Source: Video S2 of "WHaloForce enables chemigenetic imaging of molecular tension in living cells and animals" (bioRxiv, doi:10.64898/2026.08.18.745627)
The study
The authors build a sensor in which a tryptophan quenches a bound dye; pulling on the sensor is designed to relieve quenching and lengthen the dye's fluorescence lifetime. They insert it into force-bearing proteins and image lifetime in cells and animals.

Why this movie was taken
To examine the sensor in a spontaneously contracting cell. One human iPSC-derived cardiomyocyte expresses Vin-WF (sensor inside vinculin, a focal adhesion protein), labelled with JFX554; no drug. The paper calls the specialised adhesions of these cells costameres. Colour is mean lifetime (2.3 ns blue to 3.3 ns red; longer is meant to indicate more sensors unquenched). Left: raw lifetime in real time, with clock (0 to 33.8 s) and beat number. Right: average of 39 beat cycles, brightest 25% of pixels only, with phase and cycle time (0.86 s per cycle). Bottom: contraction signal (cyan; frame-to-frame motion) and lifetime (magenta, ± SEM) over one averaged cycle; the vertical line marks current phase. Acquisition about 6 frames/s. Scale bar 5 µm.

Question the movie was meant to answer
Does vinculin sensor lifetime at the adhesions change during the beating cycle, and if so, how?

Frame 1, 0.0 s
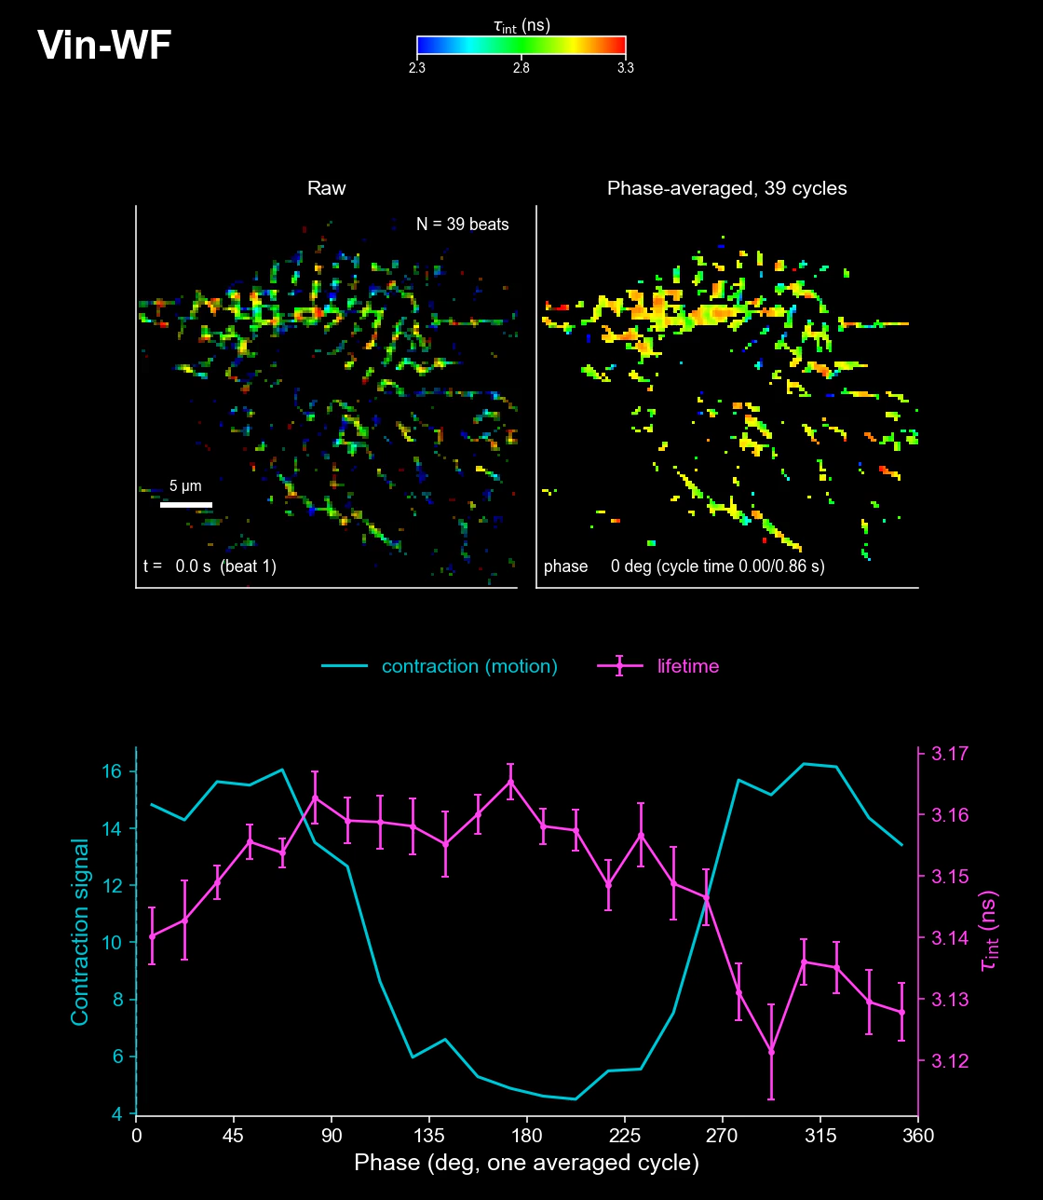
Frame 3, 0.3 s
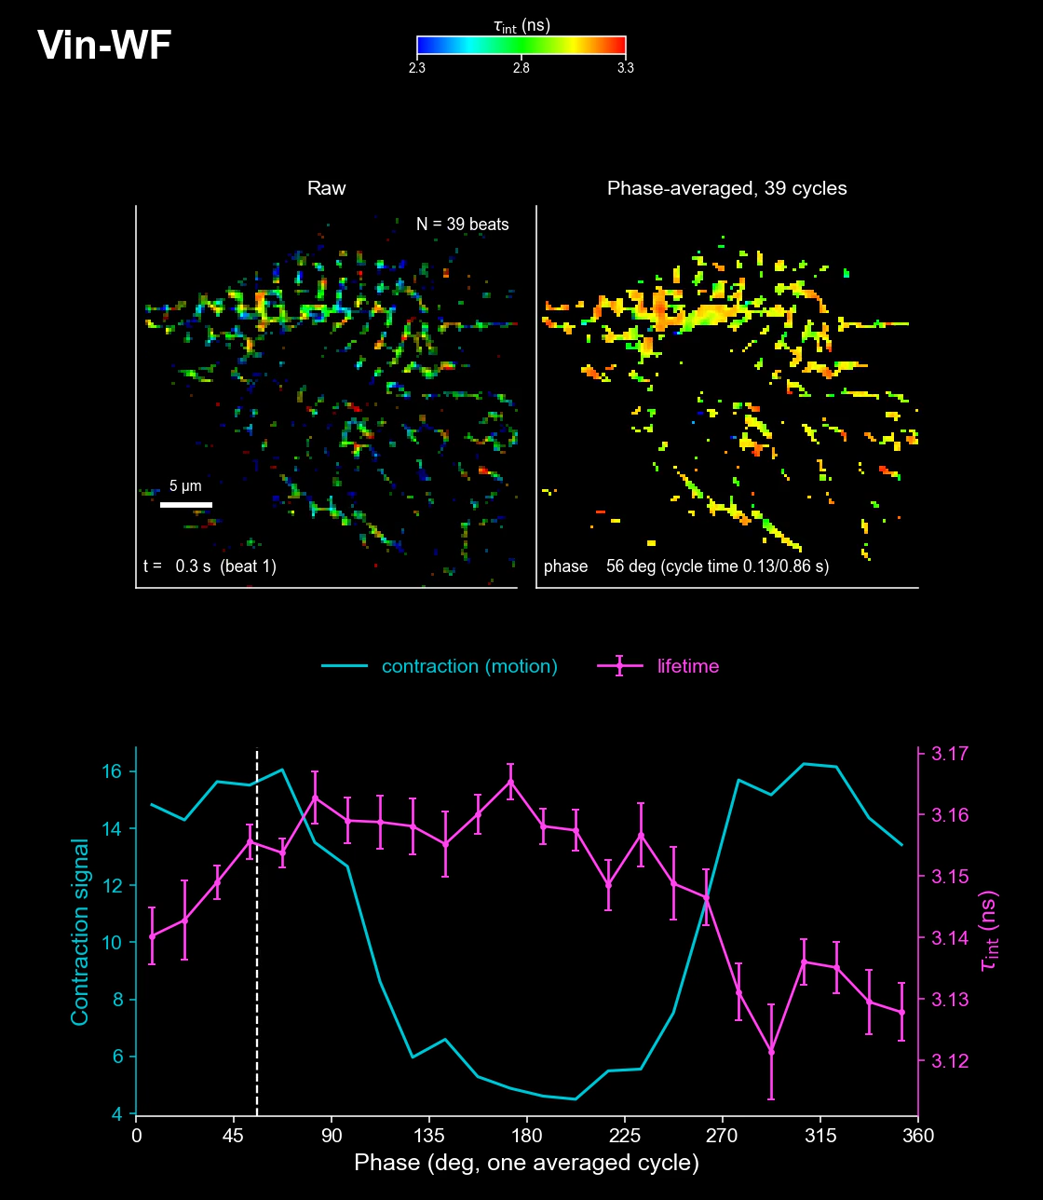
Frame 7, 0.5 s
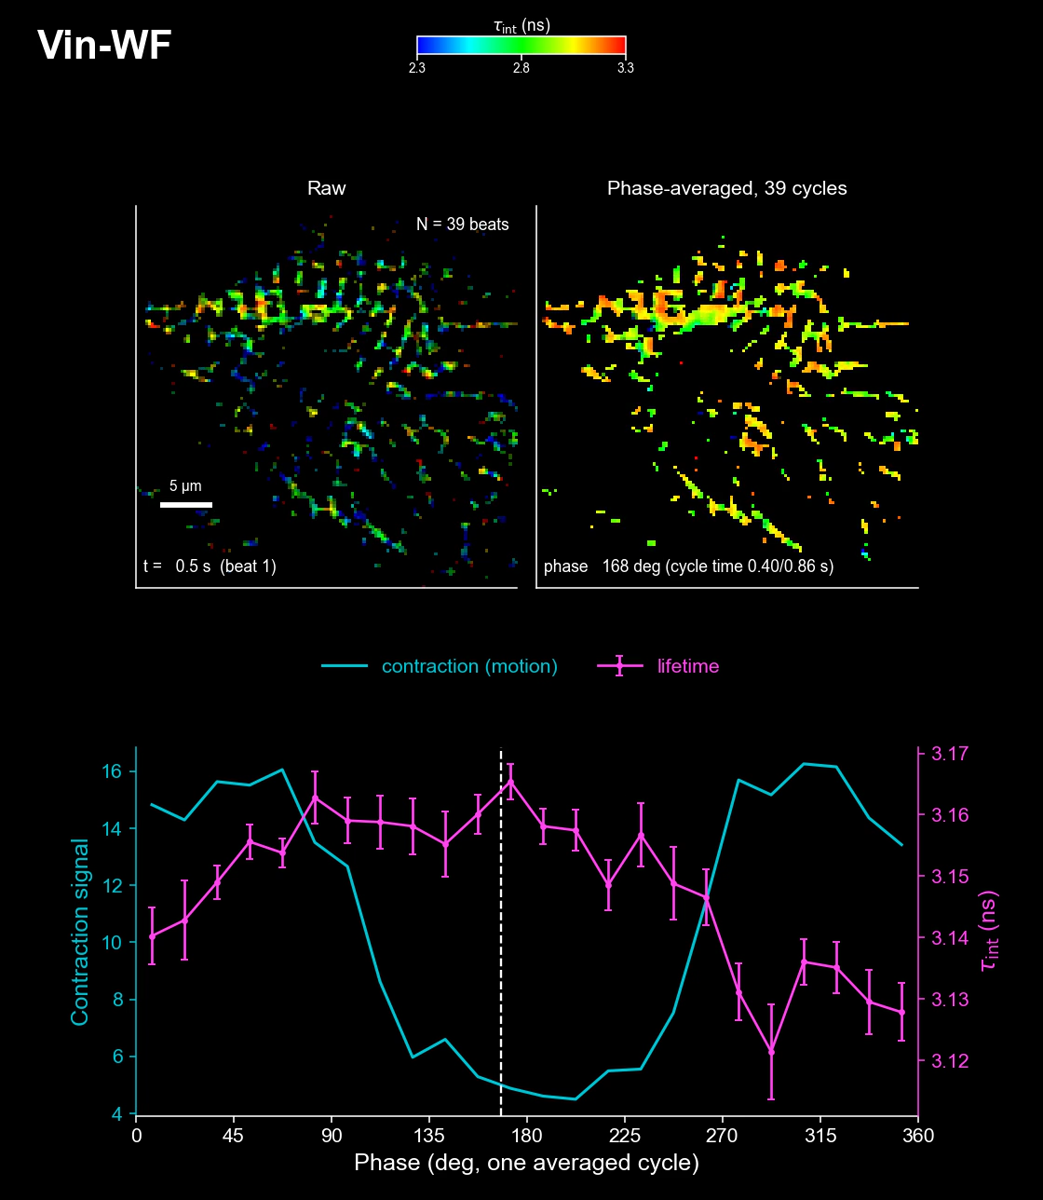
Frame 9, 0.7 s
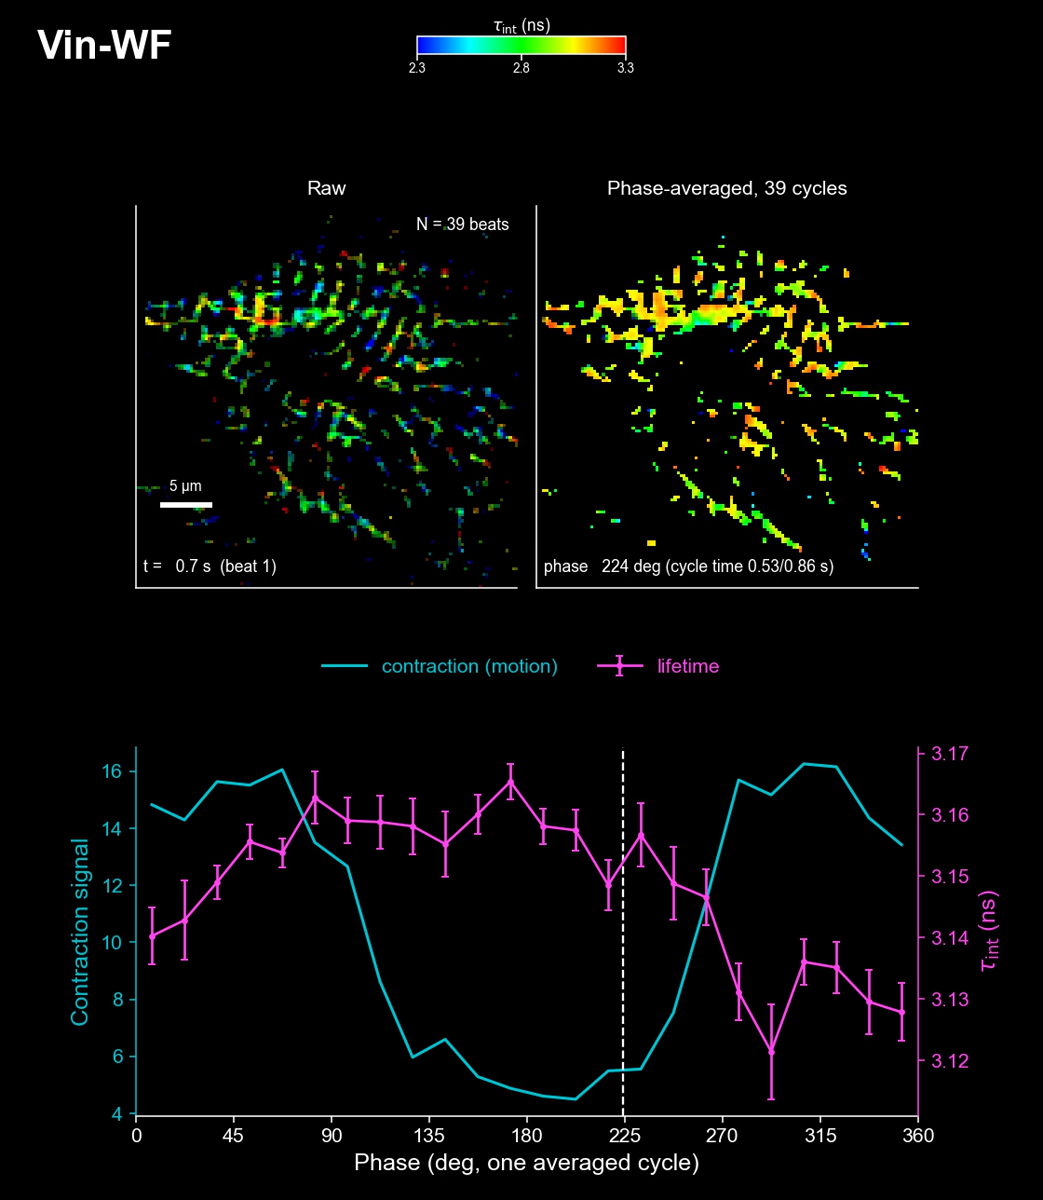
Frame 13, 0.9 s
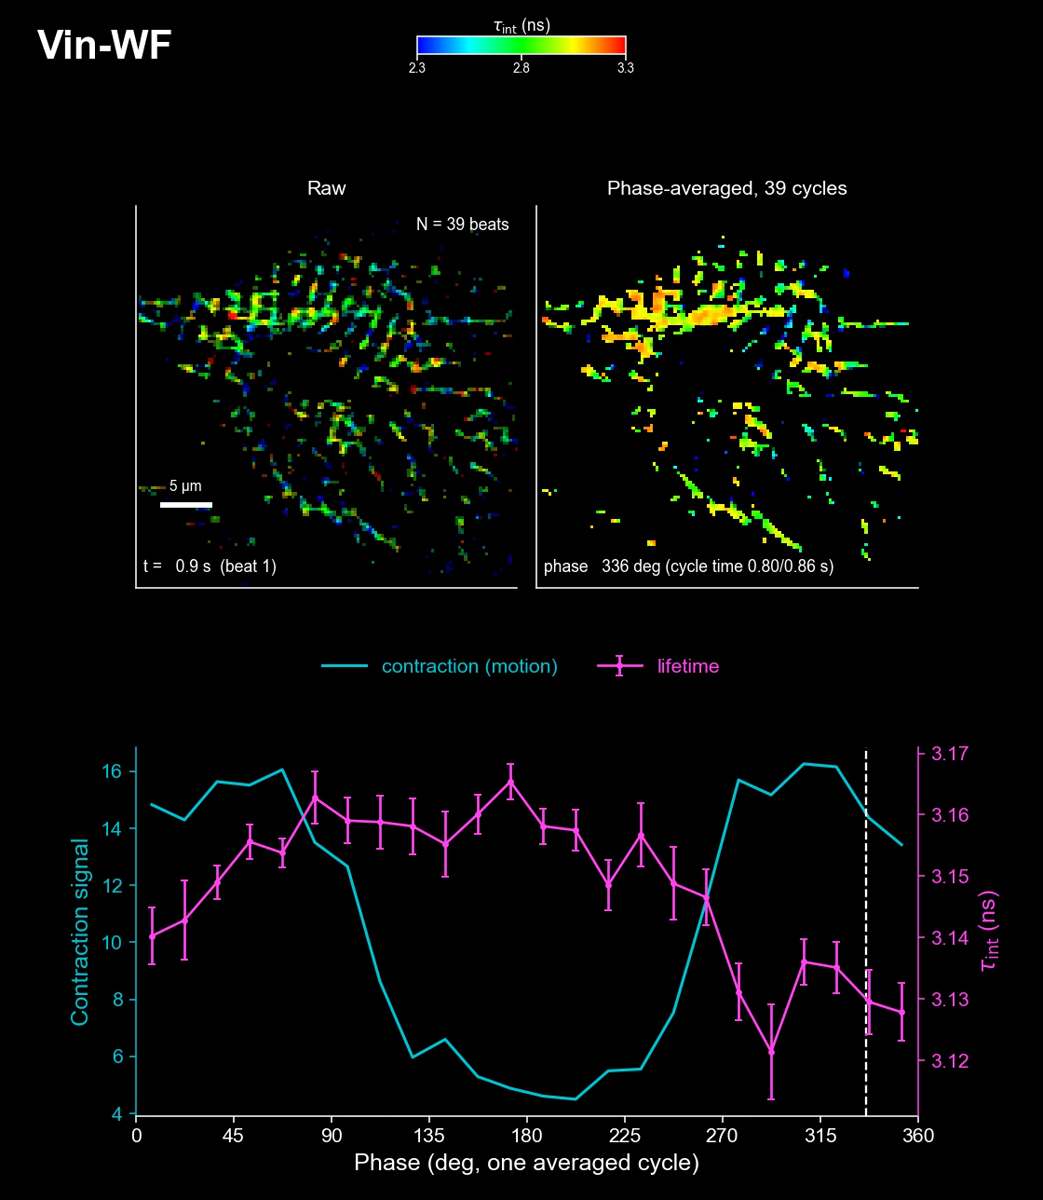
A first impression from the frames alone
Adhesions read shorter in the live map than in the average, so the lifetime estimate may depend on signal level. Seen: bright bars lie mostly near the middle of the scale (about 2.8 ns) in live frames, whereas the same bars in the average lie toward the long end (about 3 ns or more), and the curve lies at 3.12-3.16 ns. This offset is several times the beat-locked change of about 0.04 ns. Inference: with few photons, the estimate may be biased short or mixed with background; a different weighting or filter in each panel is also possible. Earlier notes found that signal in the fixed region falls by about 30% when the adhesions are pulled. If the estimate falls with signal, a dip during contraction could appear with no change in vinculin tension, even beyond simple sliding out of the region.

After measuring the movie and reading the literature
Live map reads short; this does not cause dip
In one beating heart cell the frame-by-frame lifetime map reads about 0.2 ns shorter than the 39-beat average, and one control cell whose sensor lacks the quencher shows a similar offset but no beat-locked dip, so low signal alone is unlikely to make the dip, which in the averaged map sits where adhesions slide out of a fixed region.

Limits first: one cell per construct, a rendered movie, display-scaled signal and no photons, so the deciding test, thinning real photons, could only be simulated.

In this cardiomyocyte the vinculin-sensor adhesions do look shorter-lived in the live map than in the 39-beat average: medians 2.80 and 3.04 ns, same direction in 202 of 202 frames. The pooled curve averages 3.148 ns. Colour clipping and compression do not produce the gap. Brighter frames read longer within the same pixel. One cell with the quencher-free control, Vin-cpH, has a 0.13 ns offset in 200 of 200 frames, so vinculin tension cannot be its general cause. The Methods name a downward bias of constrained fits in low-photon pixels and keep per-pixel maps for visualization. My toy fit agrees in direction but yields only about half of the Vin-WF gap to the curve.

Does the same bias create the beat-locked dip? Probably not here. The curve pools photons before fitting; in the toy a 30% loss changes a pooled fit by 0.001 ns or less. The control's displayed signal also swings with the beat, yet its curve carries 0.001 ns where the Vin-WF relation predicts about 0.0075. Against this, 3 of 23 control cells in the paper were coupled.

Sliding is the better candidate. In the averaged map the contraction-phase fall lies in 352 pixels that adhesions vacate (-0.24 ns); 128 entered pixels rise (+0.14); 141 pixels that keep an adhesion do not change (+0.006, 95% -0.010 to +0.018). Live segmented adhesions show no fall either. Fibroblasts show short-lifetime cytoplasmic Vin-WF, so losing adhesions from a fixed region should shorten its lifetime without unloading vinculin.

Several results hold this back. The averaged map is also a per-pixel fit and swings three times as much as the curve, so these sizes may include count bias. Only 14 control pixels are vacated. Kept pixels are 11% of the region and may be the least loaded. At similar displayed signal, averaged pixels still read lower in contraction. And 14 of 27 Vin-WF cells were coupled in the paper, of which I saw one.

Seen: the offset, its presence in the control, the missing dip there, and where the averaged dip lies. Inferred: low-photon fitting as cause of the offset, dilution as main cause of the dip (about 60%); some real tension change remains possible (about 30%).

The bias itself is ordinary, stated in the source and in PMC13325633. Read these maps for pattern and the curve for values; the dilution question needs raw data.

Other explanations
A. Count-dependent bias makes the curve's dip (about 7%). Against: see above. For: the averaged map is itself a per-pixel fit; its beat amplitude in Vin-WF (0.047 ns) is three times the curve's (0.0154), so the sizes of the vacated/entered changes probably include low-count bias. In the control, vacated pixels do not fall (+0.002, -0.011 to +0.015), but there are only 14 of them, and Vin-WF has the steeper bias.
B. Display choice or clipping makes the offset (about 5%): render and clipping tests say no. An undocumented filter in one panel is not excluded.
C. Real tension change contributes to the dip (about 30%). For: 14 of 27 Vin-WF cells coupled against 3 of 23 controls; pixels with steady mean signal fall 0.031 ± 0.008, though these can swap one adhesion for another, and the fall vanishes in pixels that keep their adhesion; at similar mean displayed signal averaged pixels read lower in contraction than rest (2.87 against 2.96), which neither simple count bias nor my dilution test explains fully. Against: live segmented adhesions show no fall (+0.0125 ± 0.0036; positive at all five timing shifts). That small rise is not evidence of tension: kept pixels rise 0.014 ± 0.006 in Vin-WF and 0.008 ± 0.003 in Vin-cpH. The 141 kept pixels are 11% of 1335 always-masked pixels and may be the least-loaded adhesions.
D. Dilution (about 60%): also against it, live-map values in vacated pixels, where still segmented, fall only 0.045 ± 0.012. Vin-cpH tests count bias but not dilution if its bound and diffuse pools have alike lifetimes (inferred).

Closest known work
Nearest opened outside the source: PMC13325633, pixel-wise FLIM fitting "tends to underestimate lifetime" at low photons and ROI pooling lessens it, with beating cardiomyocytes among its dynamic samples; NAD(P)H and MLE/WLS fits, no tension sensor. 
The source preprint (opened) names the same bias and remedy. Left as new: only the size of the offset in these two movies, and the unproven dilution reading in one cell.
PMC12900557 (opened): alpha-actinin-2 FRET tension in iPSC cardiomyocytes fixed in contracted or relaxed states; different protein, no live lifetime.
PMC3734241 (abstract only): global fitting for photon-limited FLIM. PMC8901740 (abstract only): ratiometric correction of motion in contracting cardiomyocytes.

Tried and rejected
- Clipping, codec and chroma loss as cause of the offset: rejected.
- Toy per-pixel NNLS: right direction, not the full Vin-WF gap.
- Timing slip between live frame and plotted phase: curve-signal r in Vin-WF runs 0.16 to 0.93 over lags -45 to +30, control -0.08 to -0.19; I therefore do not use the apparent lag as evidence. Live-map result keeps its sign at all five lags from -30 to +30.
- Steady-mean-signal pixels as a tension test (-0.031): superseded by kept-adhesion pixels.
- First curve digitisation failed, redone. Within-pixel slope first NaN, redone without saturated values.
- My first draft said all toy pooled fits agree within 0.003 ns; at 21,000 photons one toy differs by 0.0036, within its error. The 30% case differs by 0.001 or less.

